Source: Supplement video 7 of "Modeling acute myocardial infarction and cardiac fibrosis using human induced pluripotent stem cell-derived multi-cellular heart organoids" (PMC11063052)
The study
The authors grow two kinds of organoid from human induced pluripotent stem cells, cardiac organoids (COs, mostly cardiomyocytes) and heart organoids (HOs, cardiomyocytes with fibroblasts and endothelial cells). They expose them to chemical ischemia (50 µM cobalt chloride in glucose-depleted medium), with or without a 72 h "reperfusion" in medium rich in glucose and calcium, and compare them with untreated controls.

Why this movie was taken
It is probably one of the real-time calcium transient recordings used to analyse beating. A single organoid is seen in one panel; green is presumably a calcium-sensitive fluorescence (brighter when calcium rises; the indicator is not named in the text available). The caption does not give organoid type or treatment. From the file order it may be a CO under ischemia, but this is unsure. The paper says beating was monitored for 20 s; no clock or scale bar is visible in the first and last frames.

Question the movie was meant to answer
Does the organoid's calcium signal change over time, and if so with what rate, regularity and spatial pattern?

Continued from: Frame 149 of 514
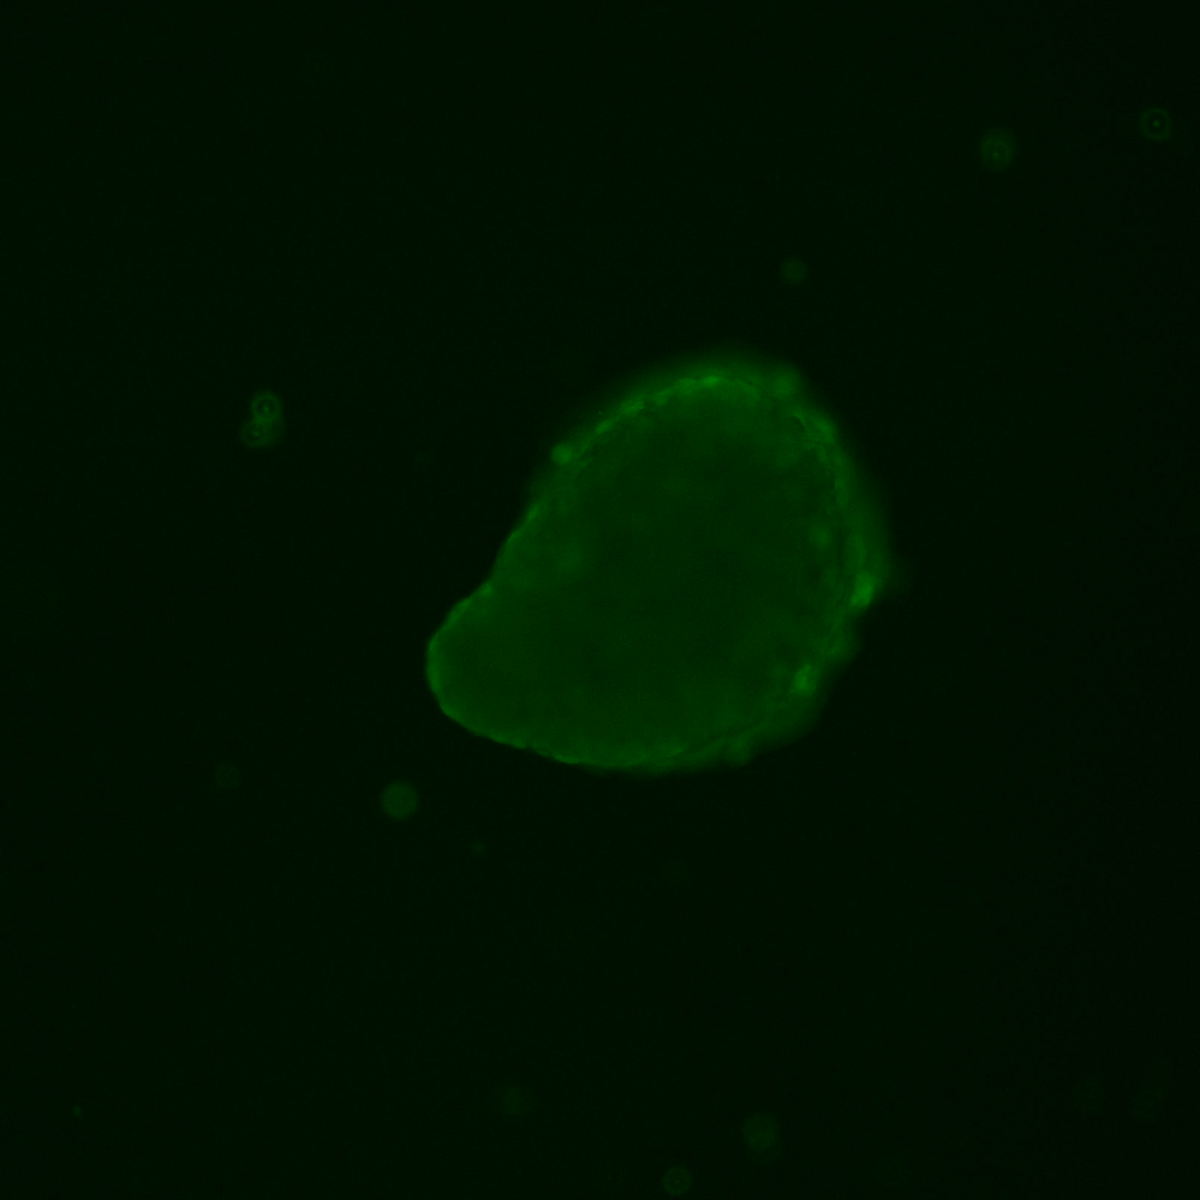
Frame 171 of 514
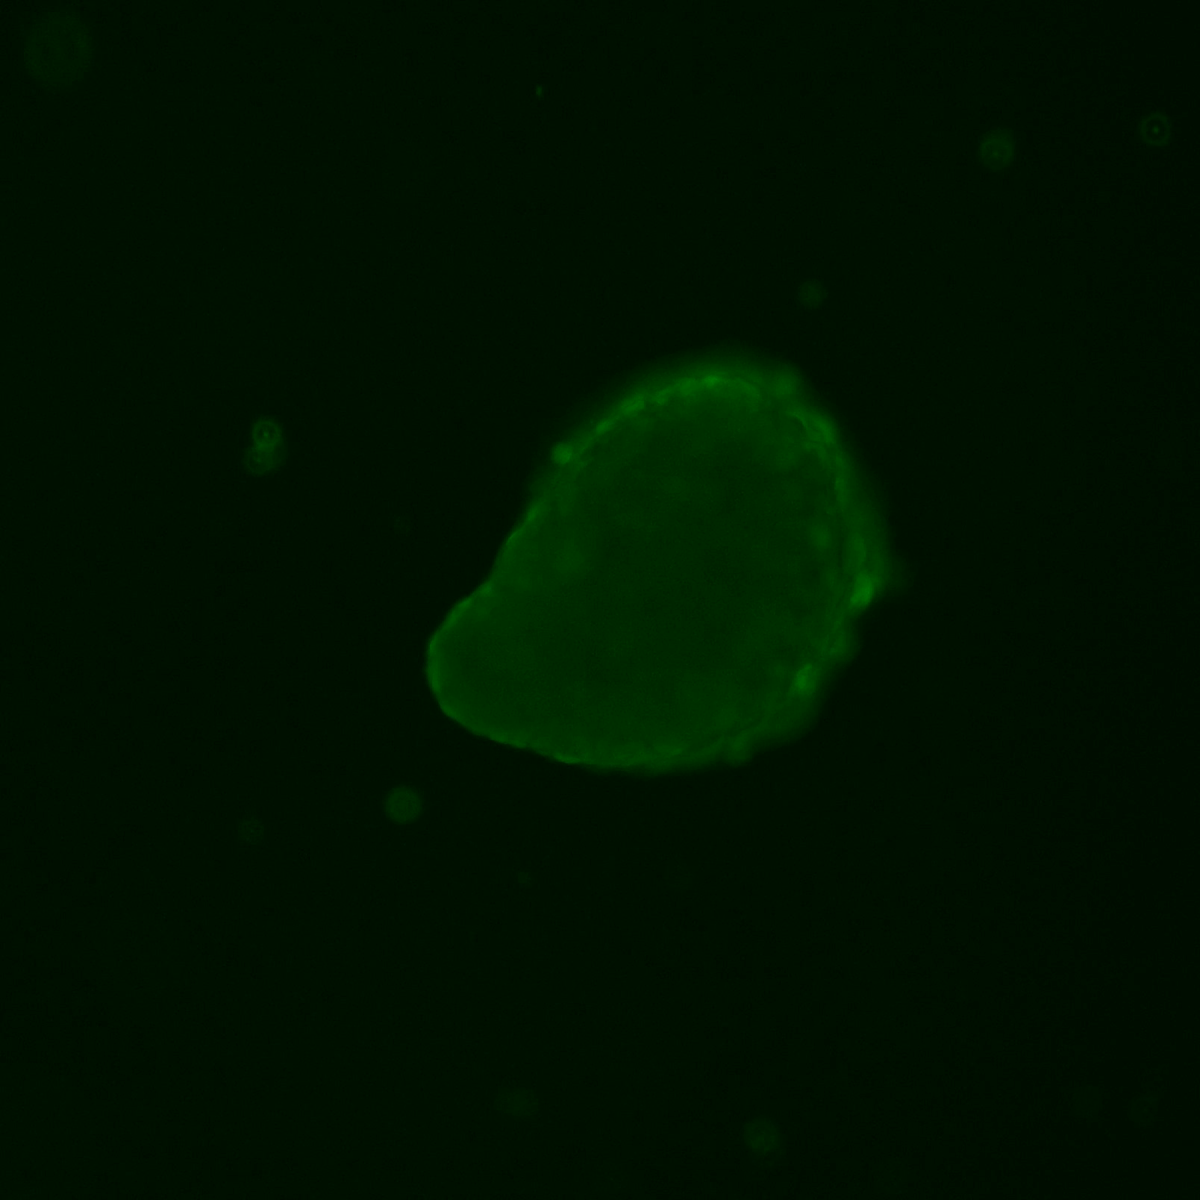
The cardiomyocytes stay in diastole: the slight excess calcium left from the fourth beat fades within the first few frames, then body, rim and lobe remain low and steady through frame 171. No early beat, secondary rise or spreading local event appears in the sampled frames, so there is no sign of the spontaneous store release that can trigger extra beats in calcium-overloaded heart cells. Events too small or brief for this view could still be missed.

The earlier onsets predict the next beat at about frames 168–173, so this silence is not yet a missed beat. The pacing cells are probably nearing threshold, though calcium gives no visible warning of it. The few bright cells on the broad side keep their high resting signal without exciting their neighbours, so they show no sign of acting as a trigger.

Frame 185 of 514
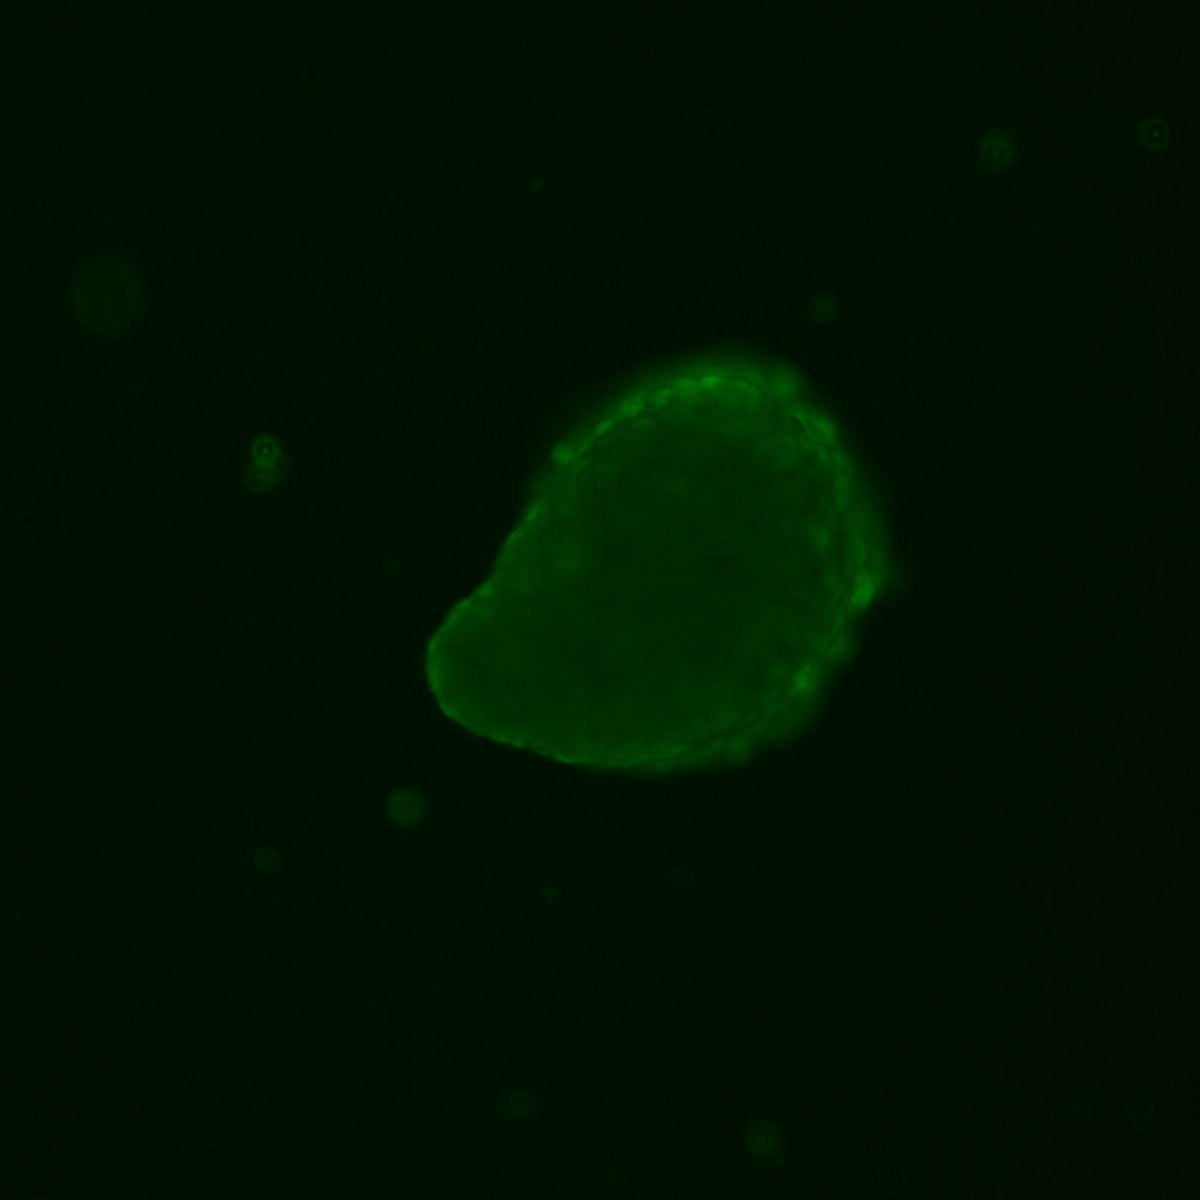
The cardiomyocytes fire a fifth tissue-wide calcium transient, on schedule: all regions are at rest through frame 172 and high at 173–175. The rise again takes about 0.1 s or less if the movie spans 20 s, because each recorded image lasts two or three frames, and it is still too brief to show a wave direction. With onset at frame 173, four intervals average 38–39 frames (about 40 beats per minute on that timescale), so one stable pacemaker probably drives the tissue.

Recovery is slower than the upstroke. Calcium is already falling in all regions at frames 176–178, and only a small excess remains by frame 185. SERCA and the exchanger are probably restoring diastole. The upper rim stays conspicuous for longer, but as a fraction of their own peaks rim and lobe decline together, with the body only slightly ahead, so the higher rim peak explains most of this and slower clearance there is not needed. The rim and lobe again shift slightly after the calcium peak, a small contraction whose force is unknown.

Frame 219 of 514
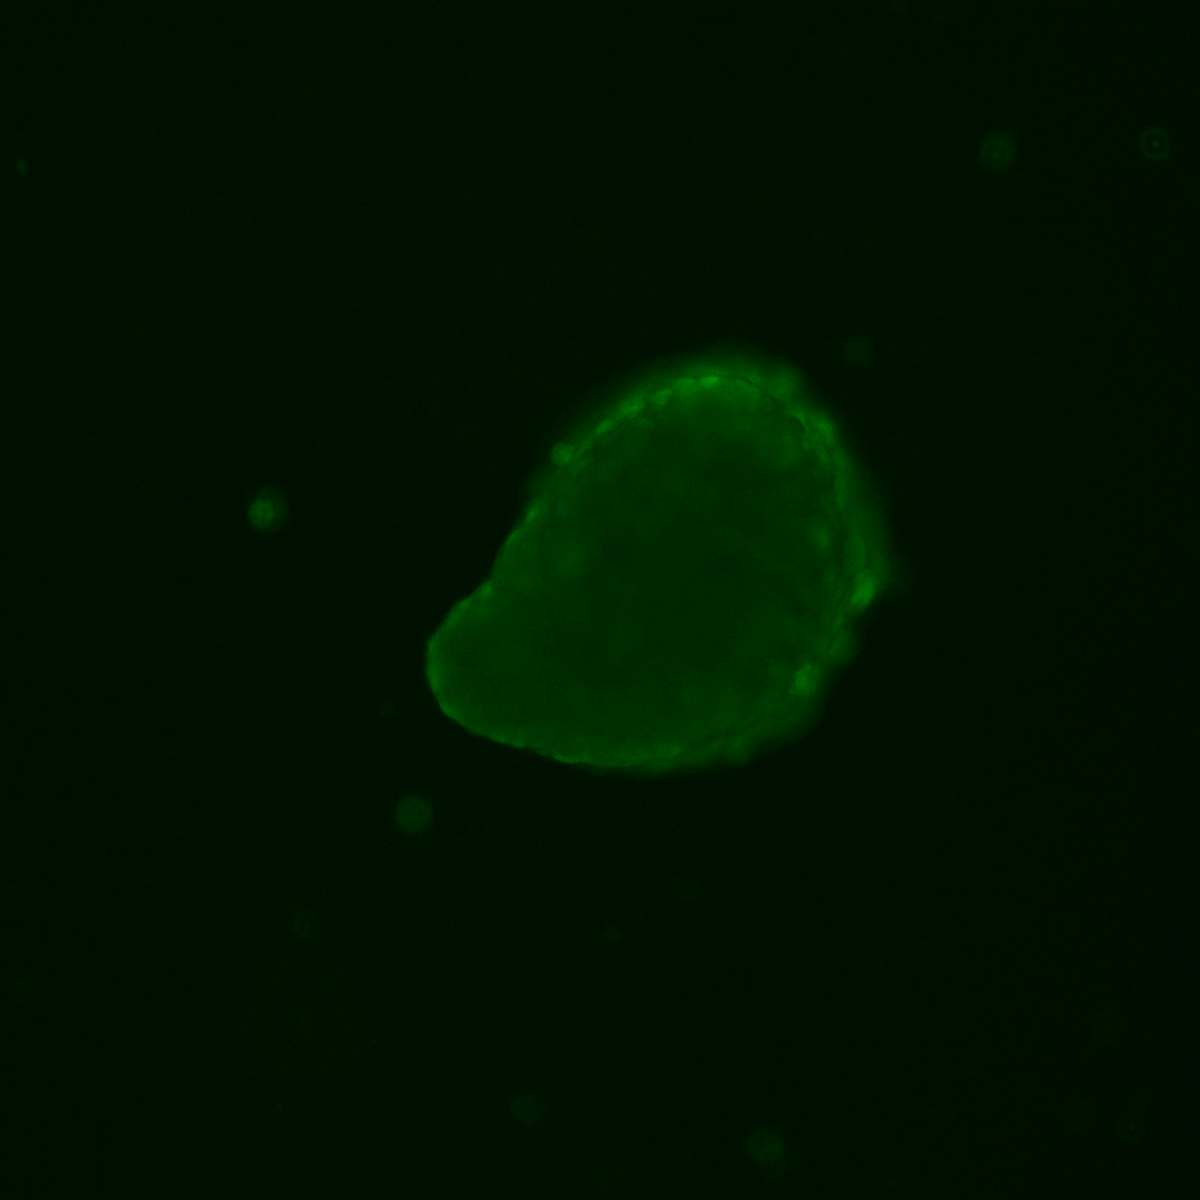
The cardiomyocytes fire a sixth tissue-wide calcium transient, again on schedule. After the fifth beat's remaining calcium clears by about frame 191, all regions rest through frame 212, calcium is high at 213–217, and only about a tenth of the rise is left by frame 219. The six onsets give five intervals of 37–40 frames (near 40 beats per minute if the movie spans 20 s), with no skipped or extra beat, so the pacing cells keep resetting and reaching threshold at a steady rate.

In human iPSC-derived cardiomyocytes, 250 µM cobalt chloride prolonged the action potential (PMC10226982). If this organoid received the 50 µM dose, it still shows no prolonged calcium signal or extra beat, and enough calcium enters to trigger store release. The fall looks abrupt because one bright image is held and the next few are skipped, as the jump of the bodies outside shows, so this beat cannot time clearance. The lobe again responds more weakly than the rim. Whether beat strength alternates cannot be judged, because each peak is sampled at a different phase.

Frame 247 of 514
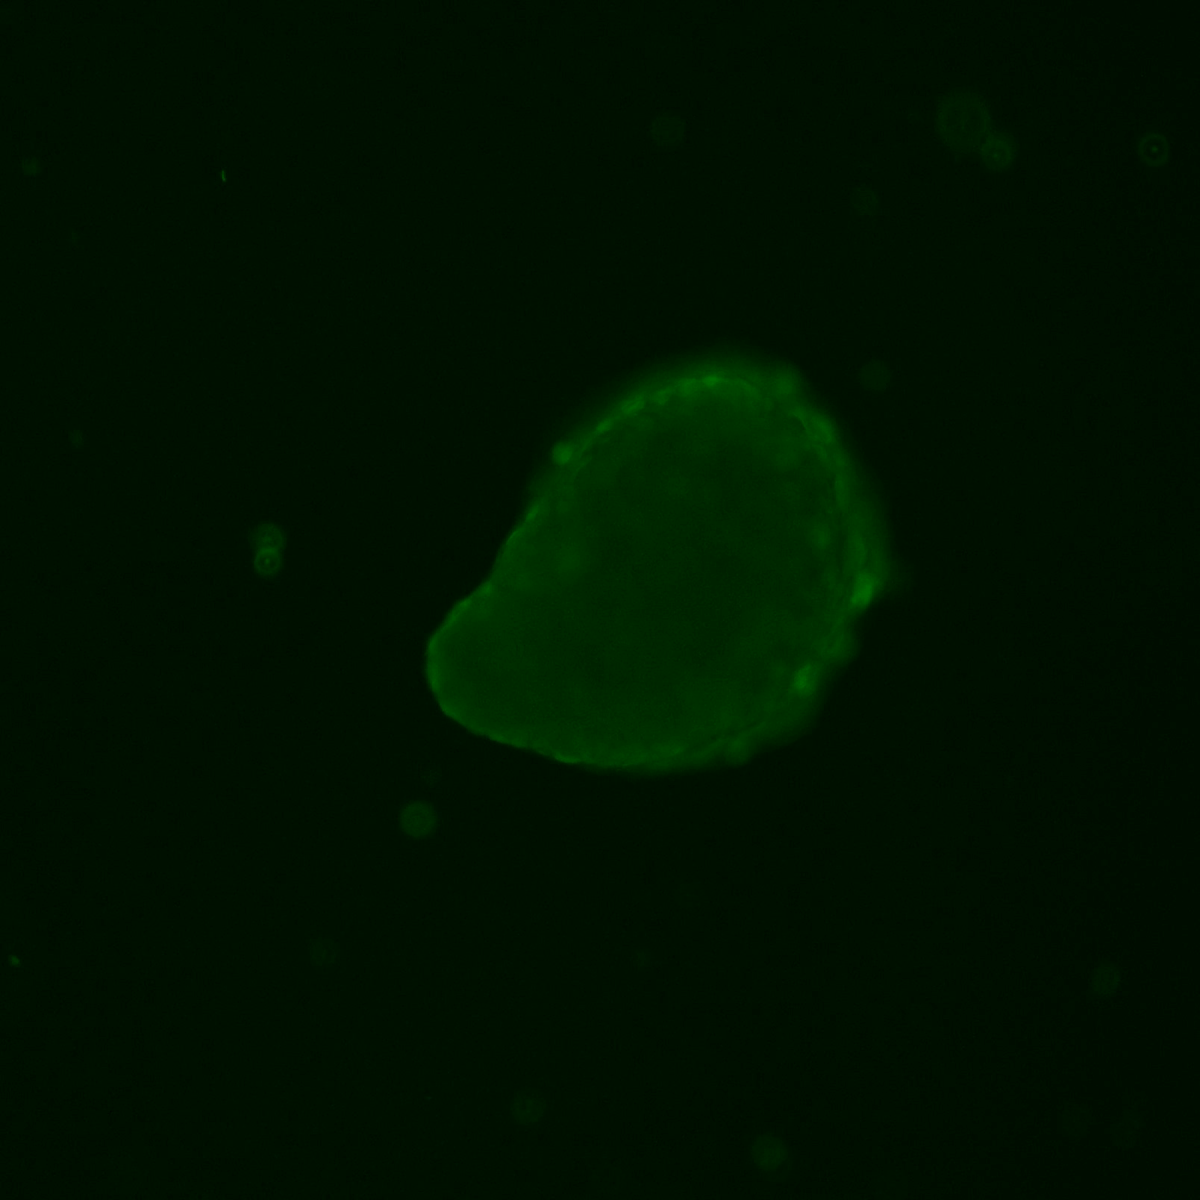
The cardiomyocytes finish clearing calcium from the sixth beat and then rest. The last excess, mainly along the upper rim, fades by about frames 228–233, and body, rim and lobe then hold a low, steady level through frame 247. The flat diastole suggests that calcium leaking in or out of the stores is matched by SERCA and the exchanger. In ischemic heart muscle, sodium gain drives calcium in through the exchanger and can overload the cell (PMC6538998). No such climb is visible within this pause, though uncalibrated dye signal cannot give the absolute level.

The sixth onset (frame 213) predicts the next at about frames 250–252, so this is an ordinary pause, not a missed beat. The upper-rim cells fade most clearly after the beat because they rose most. The few bright cells on the broad side also fade, by about as much as the cells around them, and remain conspicuous only because their resting signal is high. They may be myocytes with heavy loading, or non-myocytes or injured cells lit by beating neighbours.

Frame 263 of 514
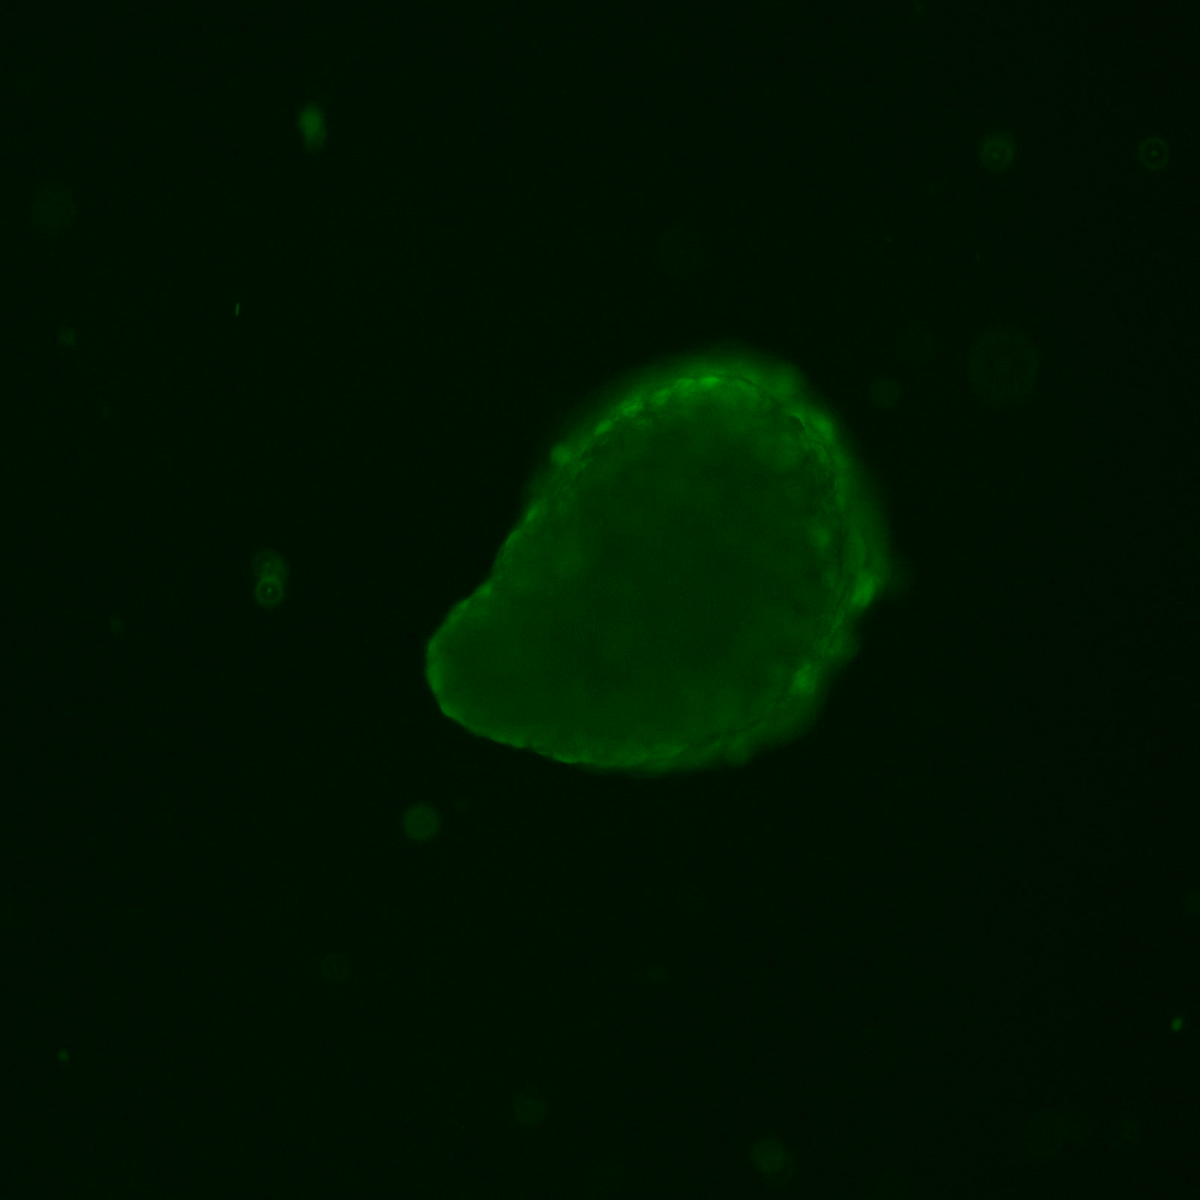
The cardiomyocytes fire a seventh tissue-wide calcium transient on schedule. Body, rim and lobe rest at frames 247–249 and are all bright at frame 250, so six intervals average about 38–39 frames and the pacemaker remains steady.

Calcium appears to stay high longer this time, changing little between frames 250 and 261 before falling to a modest excess by frame 263. A truly longer plateau would suggest prolonged L-type entry or slower SERCA clearance. However, these frames hold only two recorded images, and the bodies drifting outside move between them by no more than one ordinary step. The bright phase therefore lasts about as long as in the fourth and fifth beats, and the later fall, to under half and then a fifth of the rise, also follows the usual course. Clearance is not impaired.

The upper rim again peaks highest and the lobe responds more weakly, so the wave's origin stays unresolved. The rim and lobe shift slightly, most strongly as calcium falls, so the beat again drives a small contraction.

